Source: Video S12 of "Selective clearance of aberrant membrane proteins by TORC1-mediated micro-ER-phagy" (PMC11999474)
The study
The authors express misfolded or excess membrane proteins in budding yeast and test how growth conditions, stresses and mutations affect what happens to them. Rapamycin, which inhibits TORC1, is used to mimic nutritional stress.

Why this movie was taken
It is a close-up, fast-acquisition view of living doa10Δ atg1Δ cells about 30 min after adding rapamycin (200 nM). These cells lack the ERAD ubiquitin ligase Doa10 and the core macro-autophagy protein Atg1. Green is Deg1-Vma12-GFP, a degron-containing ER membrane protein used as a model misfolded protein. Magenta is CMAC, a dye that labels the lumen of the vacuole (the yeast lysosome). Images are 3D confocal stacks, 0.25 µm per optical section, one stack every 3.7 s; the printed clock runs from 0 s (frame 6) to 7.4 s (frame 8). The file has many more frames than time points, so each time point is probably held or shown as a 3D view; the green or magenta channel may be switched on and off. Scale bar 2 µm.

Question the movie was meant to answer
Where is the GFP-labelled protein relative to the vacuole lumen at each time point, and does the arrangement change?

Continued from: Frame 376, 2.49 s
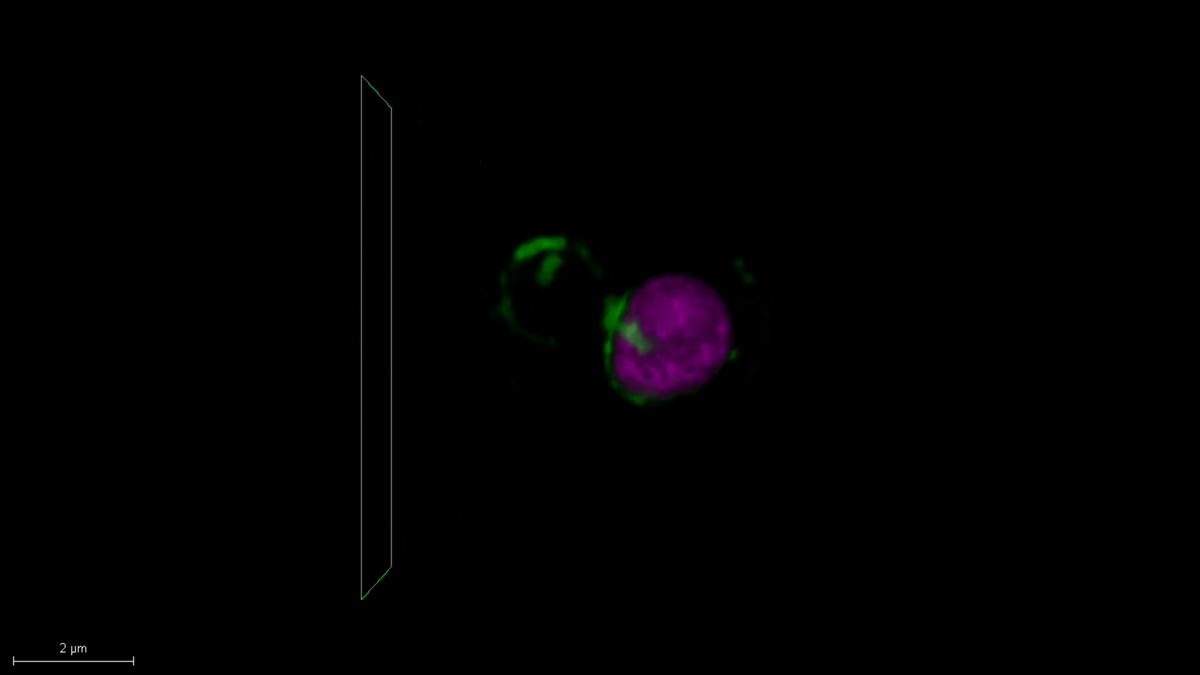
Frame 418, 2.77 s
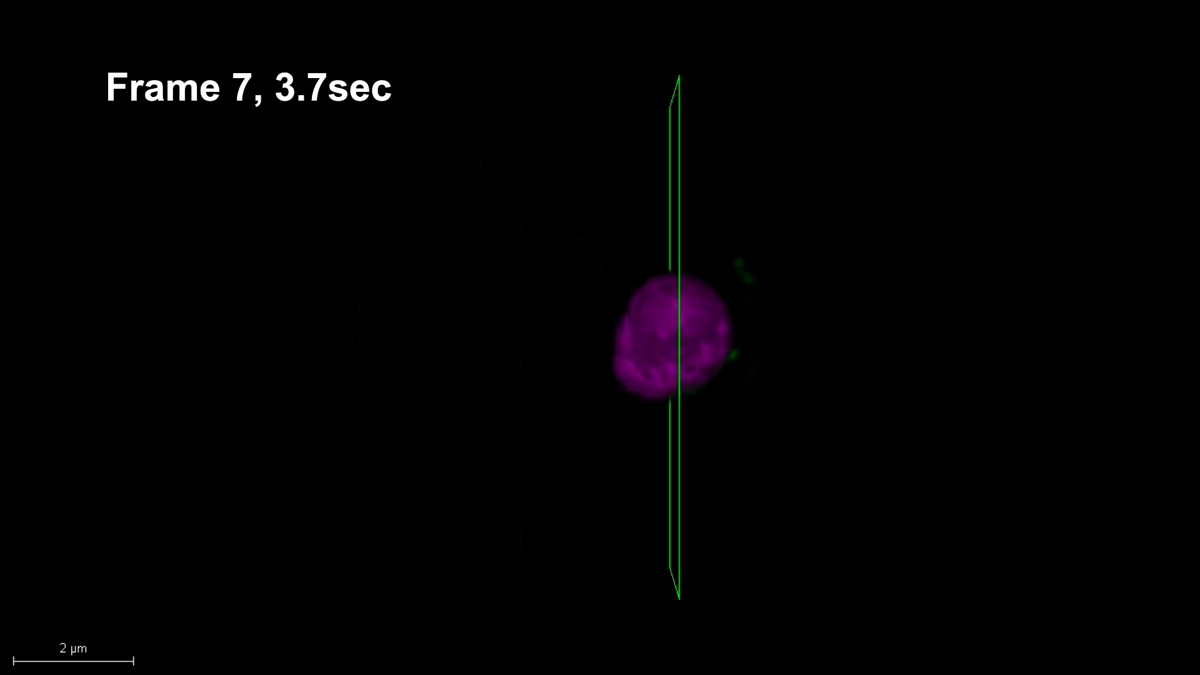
The clock now reads 3.7 s, confirming that the projection belongs to the next stack: Deg1-Vma12-GFP changed its arrangement within one 3.7 s interval. Nothing has moved since; a new cutting plane removes GFP from the nuclear envelope, then from the juxtavacuolar strip, and finally from the projection.

When most of the strip has been cut away, the projection persists over the CMAC signal, so its GFP extends past the vacuole's edge rather than being the strip's outer rim. About 0.7 µm in 3.7 s needs roughly 0.2 µm/s. ER networks rearrange rapidly and continually in other cells (PMC8355327), so ER sliding over the vacuole or pushing into it could plausibly be this fast.

With the GFP gone, the vacuole keeps its egg shape, with a flattened upper nucleus-facing shoulder but no distinct gap in CMAC where the projection lay. An open, wide invagination is therefore not evident, although a narrow one could be below resolution or buried in the uncut CMAC. Inside versus on top remains unsettled.

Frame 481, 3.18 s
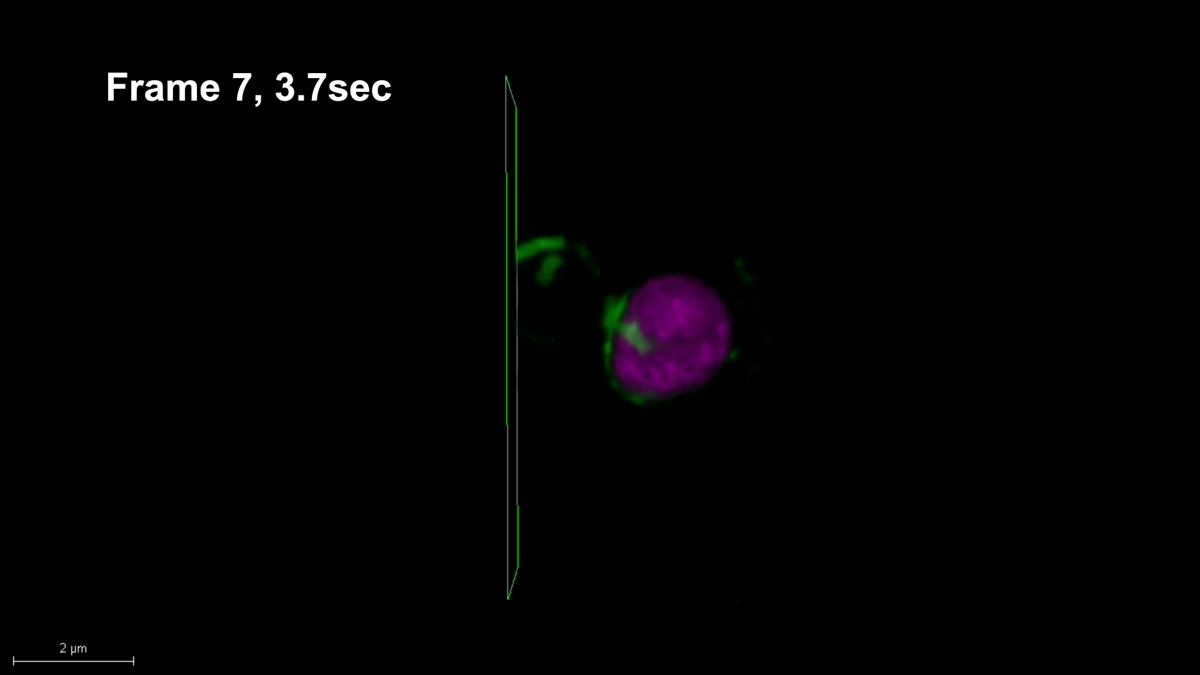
The cell is still in its 3.7 s state. The cutting plane finishes removing Deg1-Vma12-GFP and withdraws, and the projection returns in the same place and shape, so nothing has moved or been degraded.

The projection arises from the ER strip where its broad upper part narrows into the thin layer around the vacuole, and tapers obliquely toward the lumen's centre. Its GFP appears blended with CMAC, whereas ER behind this vacuole was largely hidden at 0 s. That makes a position behind the vacuole unlikely, leaving ER lying over the near surface or inside the near part of the lumen. Its base still abuts the strip, so if this is microautophagy, the fold has probably not pinched off.

CMAC looks about a quarter dimmer where the projection lies, but only while its GFP is displayed. Once the GFP is cut, dye at the site is as bright as in the rest of the lumen. The dimming is therefore GFP masking the dye, and gives no sign of a fold that excludes it. The nuclear-envelope arc is returning and still points toward the strip, with a faint gap between them.

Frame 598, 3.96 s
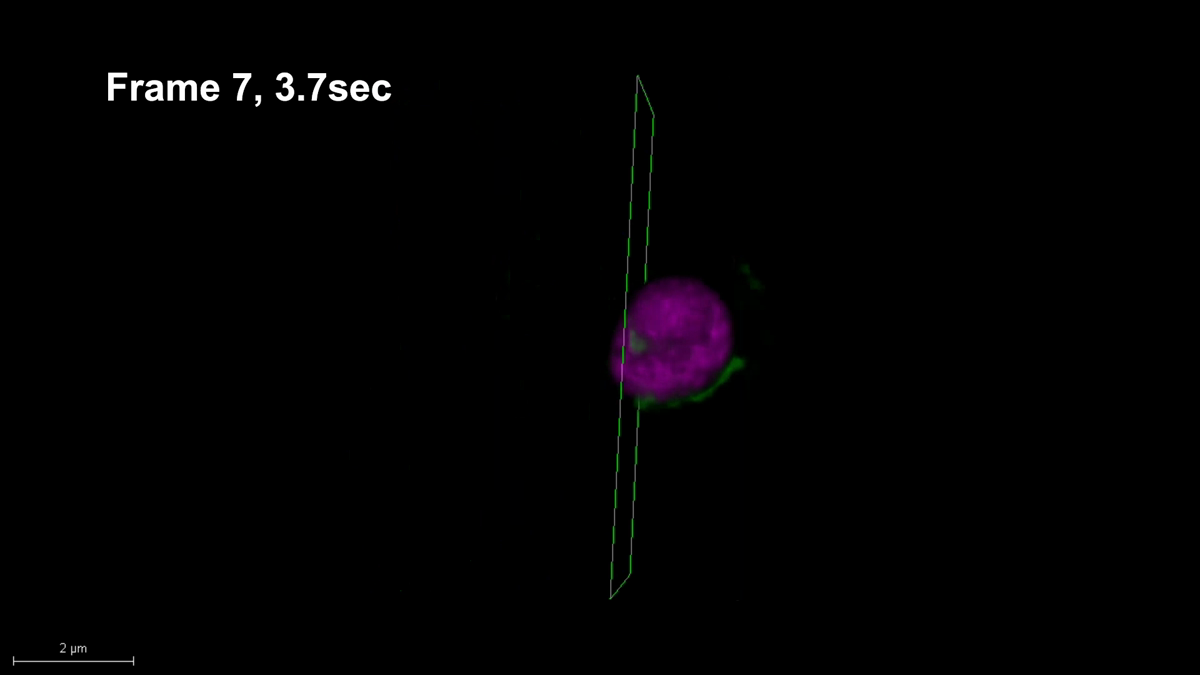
The cell is still in its 3.7 s state: the GFP is restored, the stack is turned, and a second cutting sweep begins, so Deg1-Vma12-GFP has not moved or been degraded. The turn tests where the projection lies. As the lower juxtavacuolar strip slips behind the vacuole and the ER layer along its lower far side emerges, the projection stays well inside the CMAC outline, barely shifting relative to it. ER on the near surface should slide further toward the nucleus-facing edge, so this modestly favours GFP within a pocket reaching into the vacuole, although the turn is small.

The sweep then removes the nuclear envelope, the strip and the projection's base, leaving its tip flanked by CMAC. From this angle a slight dim gap separates strip and projection, so their continuity is less certain than I suggested; a thin neck or complete detachment could explain it. The far-side layer shows that ER still cups the vacuole as it did at 0 s.

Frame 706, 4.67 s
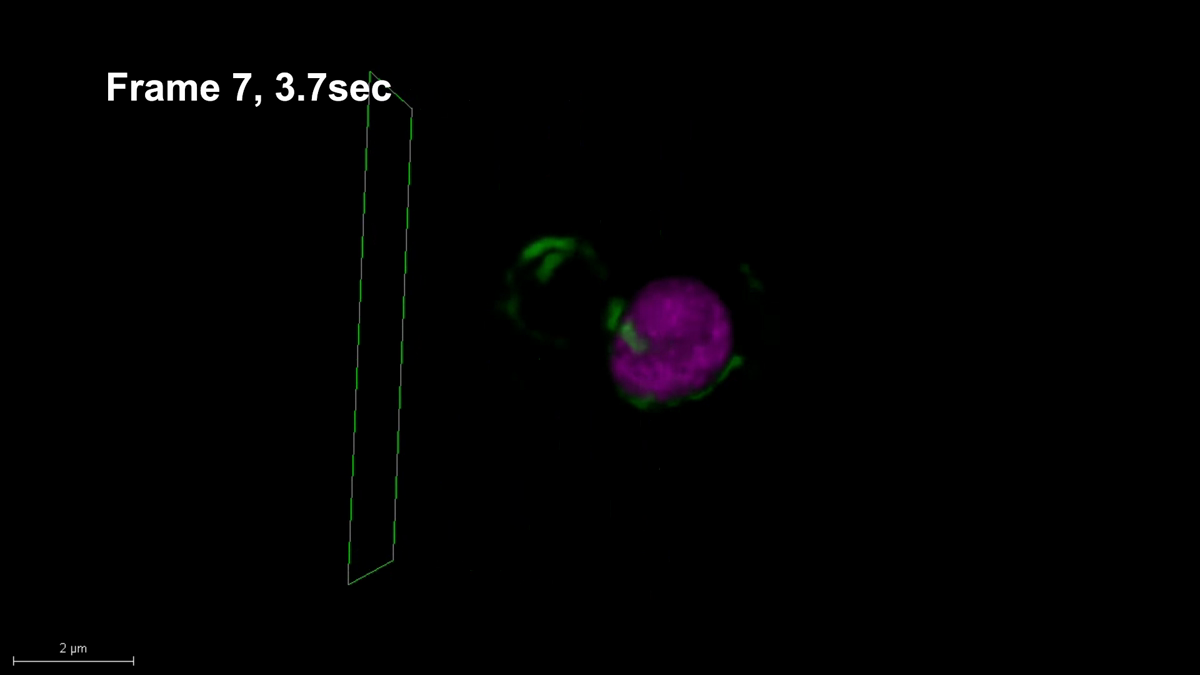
The cell is still in its 3.7 s state: the cutting plane removes the last Deg1-Vma12-GFP and then withdraws, and the ER returns unchanged, so neither uptake nor degradation occurs here.

With the GFP gone, the vacuole again has a flattened upper nucleus-facing shoulder. The juxtavacuolar strip returns along this shoulder, and the projection starts beside the strip's lower end and runs about 0.6 µm into the CMAC outline. ER contact and vacuolar deformation therefore coincide, as an early inward fold might produce, although a pressing nucleus could also flatten the vacuole. With GFP cut, CMAC at the projection's site is slightly dimmer than the lumen's average from this angle, but hardly dimmer than its immediate surroundings, and no clear-edged cavity is visible. A narrow pocket is therefore possible but not shown.

The dim gap between strip and projection persists, but it is near or below the resolution limit and cannot show whether a neck has been severed. The short bar within the nuclear-envelope outline also returns; it could be envelope surface seen obliquely rather than GFP inside the nucleus.

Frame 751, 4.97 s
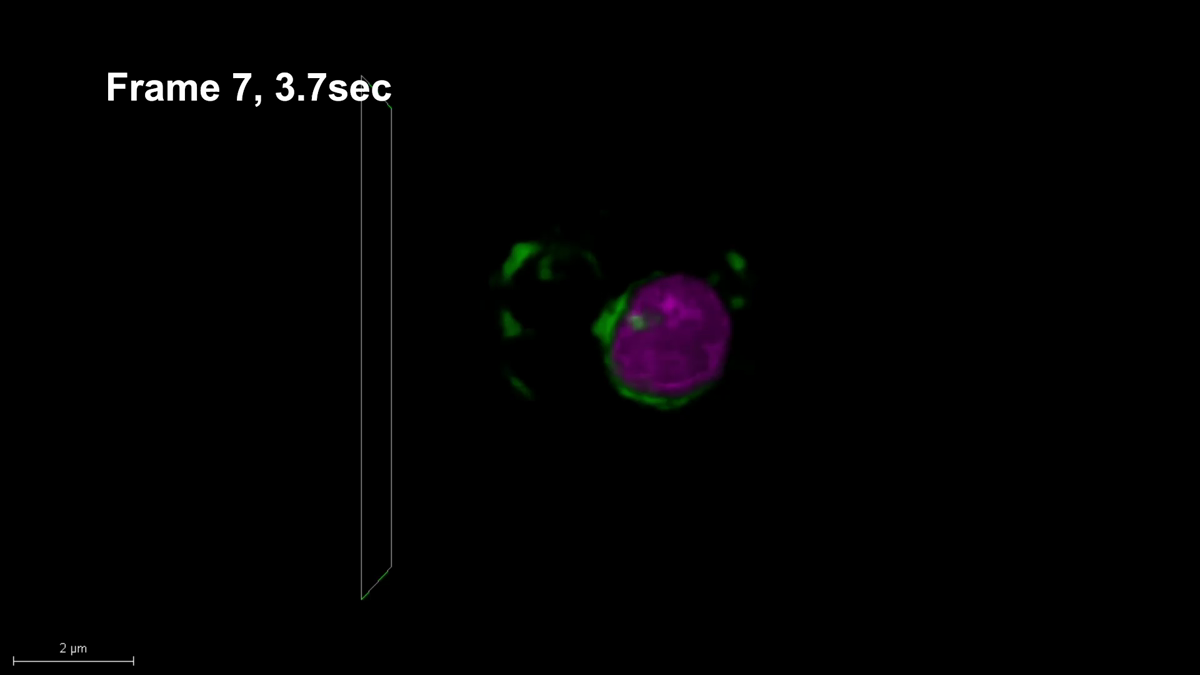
The ER–vacuole arrangement changes again: the tapering Deg1-Vma12-GFP projection is replaced by a compact body about 0.3 µm across, with a fainter tail, inside the CMAC outline. Body and tail together span nearly 0.6 µm, little less than the projection, and lie about 0.25 µm further up the vacuole's nucleus-facing shoulder, so the GFP has shifted along the vacuole as well as condensed. The clock still reads 3.7 s, but the abrupt change at an unchanged angle suggests this is already the 7.4 s stack.

Just before this, turning the 3.7 s view back had nearly closed the gap between strip and projection, so that gap was poor evidence of detachment. Now a thin CMAC-containing rim with little GFP separates the body from the ER strip. A shortened or pinching-off microautophagic fold could look like this, but so could a tubule that slid over the near surface, or a neck out of view. CMAC is dim beside the body's inner end, but the tail's own GFP would mask dye there, so this does not show a dye-excluding membrane.

The vacuole is only slightly rounder, with its shoulder still flattened, and ER forms a more continuous cup along its nucleus-facing side and underneath. The strip and cortical ER have brightened again, so their dimming at 3.7 s was not degradation. The nuclear envelope looks patchier, probably because a different depth or shape was sampled.

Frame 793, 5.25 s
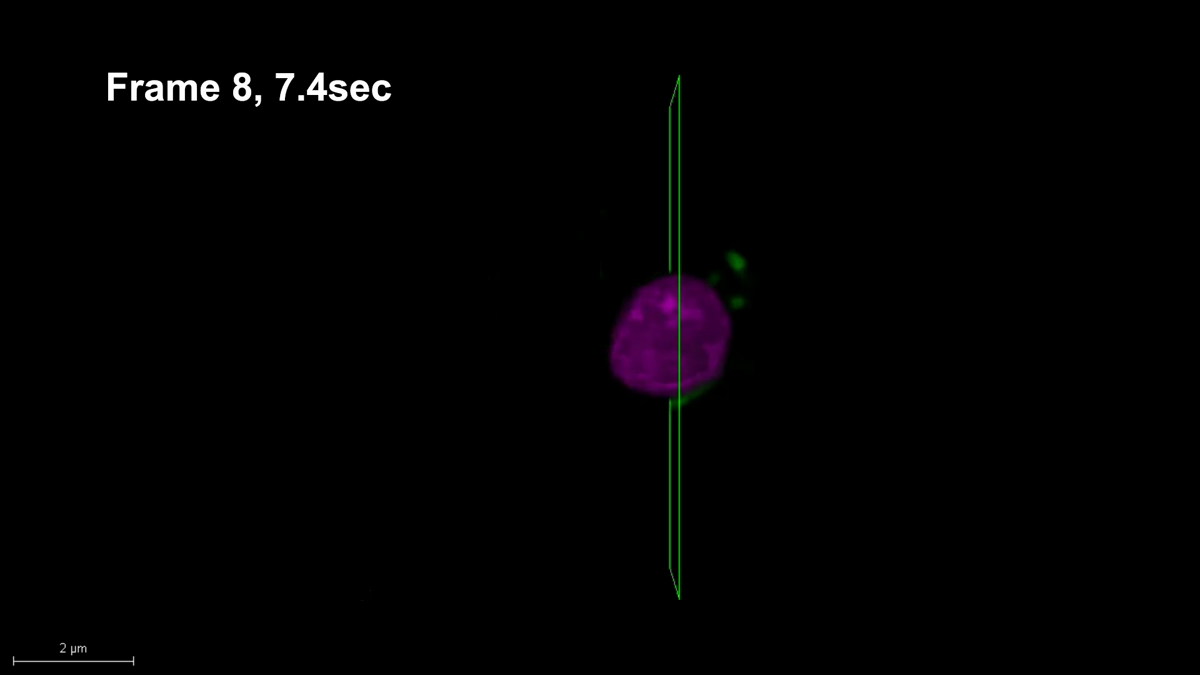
The clock now reads 7.4 s, confirming that the compact Deg1-Vma12-GFP body belongs to the third stack: the tapering projection gave way to it within one 3.7 s interval. Nothing has moved since. A cutting plane removes the nuclear envelope, then the juxtavacuolar strip, then the body, leaving the probable cortical ER and a trace of the layer under the vacuole.

When most of the strip has gone, the body and its faint tail remain within the CMAC outline, so they are not simply the strip's inner edge. With the GFP removed, CMAC is bright at or beside the body's site rather than absent, so the dimness seen there earlier was GFP masking the dye. A membrane-enclosed body too small to displace visible dye, or ER overlying the lumen, could both produce this overlap.

The vacuole's nucleus-facing shoulder is still flattened where the ER strip lies, so ER contact and deformation still coincide. Uptake remains plausible, but pinching off is not shown.

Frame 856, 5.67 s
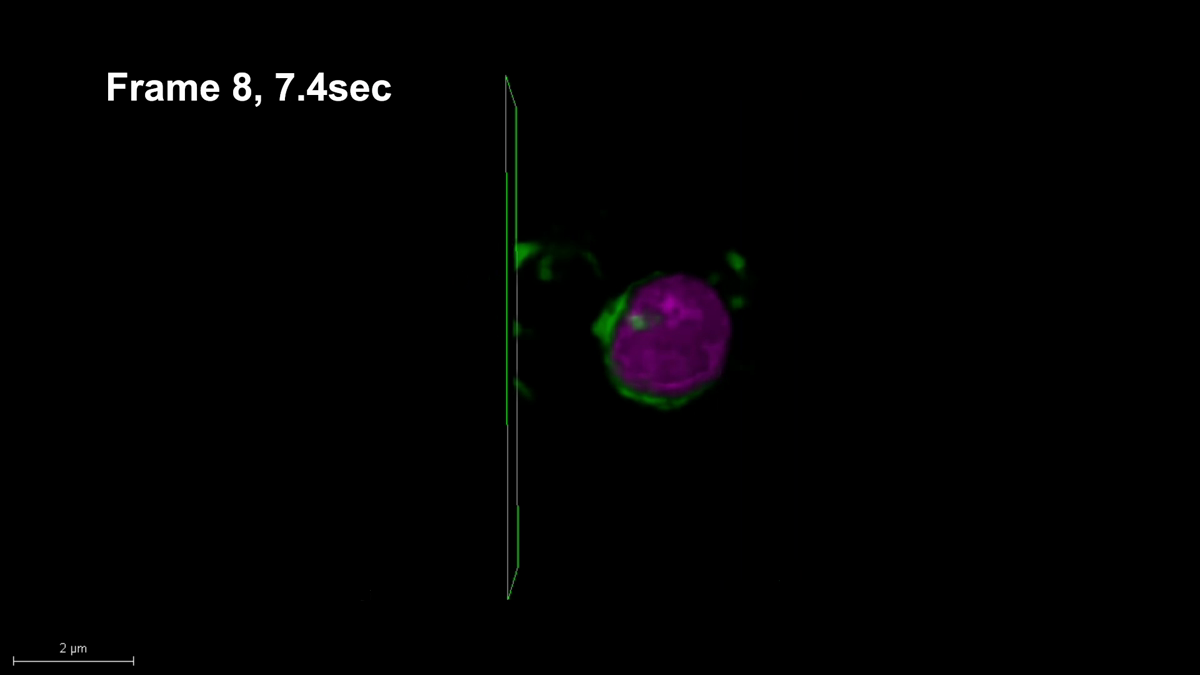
The cell is still in its 7.4 s state: the cutting plane removes the remaining cortical ER and the layer under the vacuole, then withdraws. Deg1-Vma12-GFP returns in the same places, with no degradation or further uptake.

The compact body again lies just inside the CMAC outline, beside the broadest part of the juxtavacuolar strip, and its faint tail points toward the lumen's centre. A thin CMAC-containing rim still separates body from strip, as expected if a microautophagic fold had narrowed at its neck or closed. The body is near the resolution limit, however, and was cut from only one direction, so ER on the near surface remains possible. Its GFP blends with a bright CMAC patch, and no cavity shows there when GFP is absent.

The ER cup stays close around the vacuole, but the returning nuclear-envelope arc stops about 0.5 µm short of the strip. The envelope connection suggested at 0 s is therefore not evident now, perhaps because that membrane is too dim to display.

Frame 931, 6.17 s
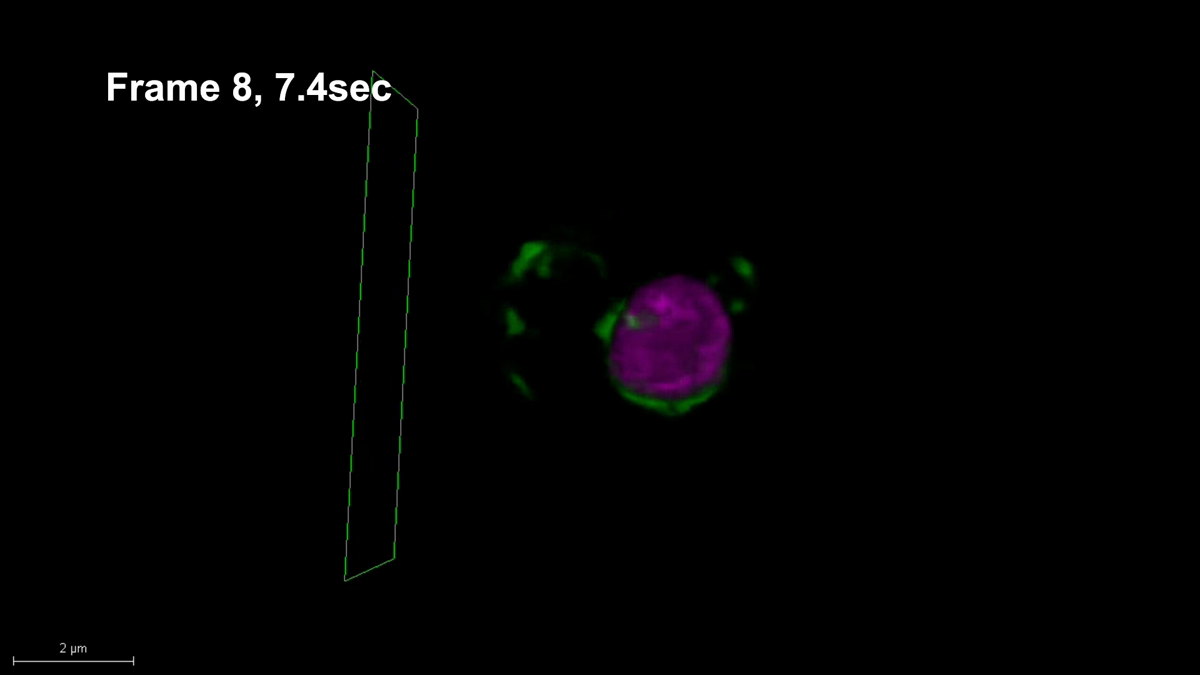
The cell is still in its 7.4 s state: the cutting plane clears the nuclear side, restoring Deg1-Vma12-GFP in a patchy nuclear-envelope ring, and the stack then begins to turn. The ER has therefore not moved or been degraded.

As the juxtavacuolar strip narrows against the vacuole and the layer beneath emerges more fully, the compact body stays inside the CMAC outline. It shifts nearly 0.1 µm toward the nucleus-facing edge, while cortical ER beyond the vacuole shifts the opposite way. This parallax places the body in the vacuole's near half, compatible with either a shallow microautophagic pocket or ER lying on the near surface. The CMAC-containing rim between body and strip narrows slightly but does not close, and it still holds little GFP. The two are therefore separate at this resolution from both angles, although a thin neck would not be visible.

The lower part of the ER cup remains continuous, but the nuclear-envelope arc still ends short of the strip, leaving their connection unresolved.

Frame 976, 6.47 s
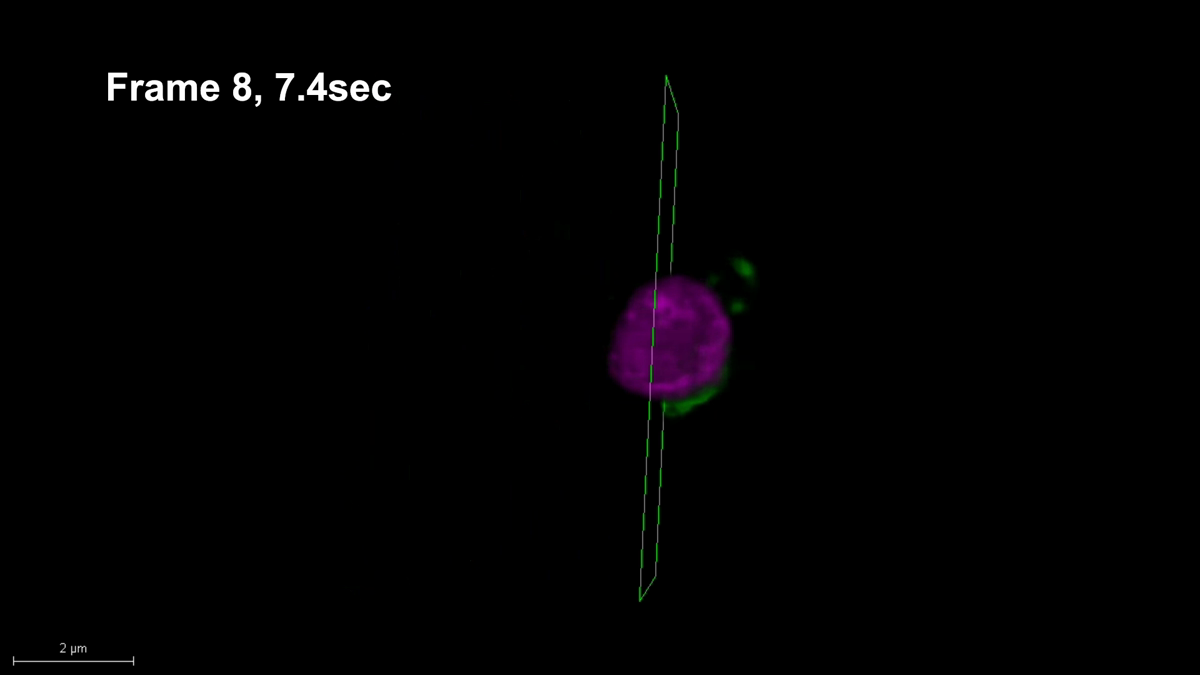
The cell is still in its 7.4 s state: a second cutting sweep, from the turned angle, removes Deg1-Vma12-GFP from the nuclear envelope, then the juxtavacuolar strip, then the compact body. None of this is degradation or uptake.

When only a sliver of the strip is left, the body and its faint tail remain inside the CMAC outline. They now outlast the strip from two angles, so they are unlikely to be the strip's edge seen in projection. The rendered vacuole hides what lies behind it, including the cutting plane's rear edge, which argues against a position behind the lumen. Blending with CMAC is a weaker clue: the strip's inner margin also overlaps dye, and ER on the near surface could mix with it through axial blur. The turn is more useful. The body shifted about 0.08 µm, less than the 0.12–0.14 µm shift of the CMAC texture, which probably marks the vacuole's near surface. That modestly favours a position below the surface, in a shallow microautophagic pocket.

With the GFP gone, CMAC fills the site without an obvious cavity, and the nucleus-facing shoulder stays flattened. Any pocket is therefore small, and its closure is unproven. The ER layer beneath the far side remains.

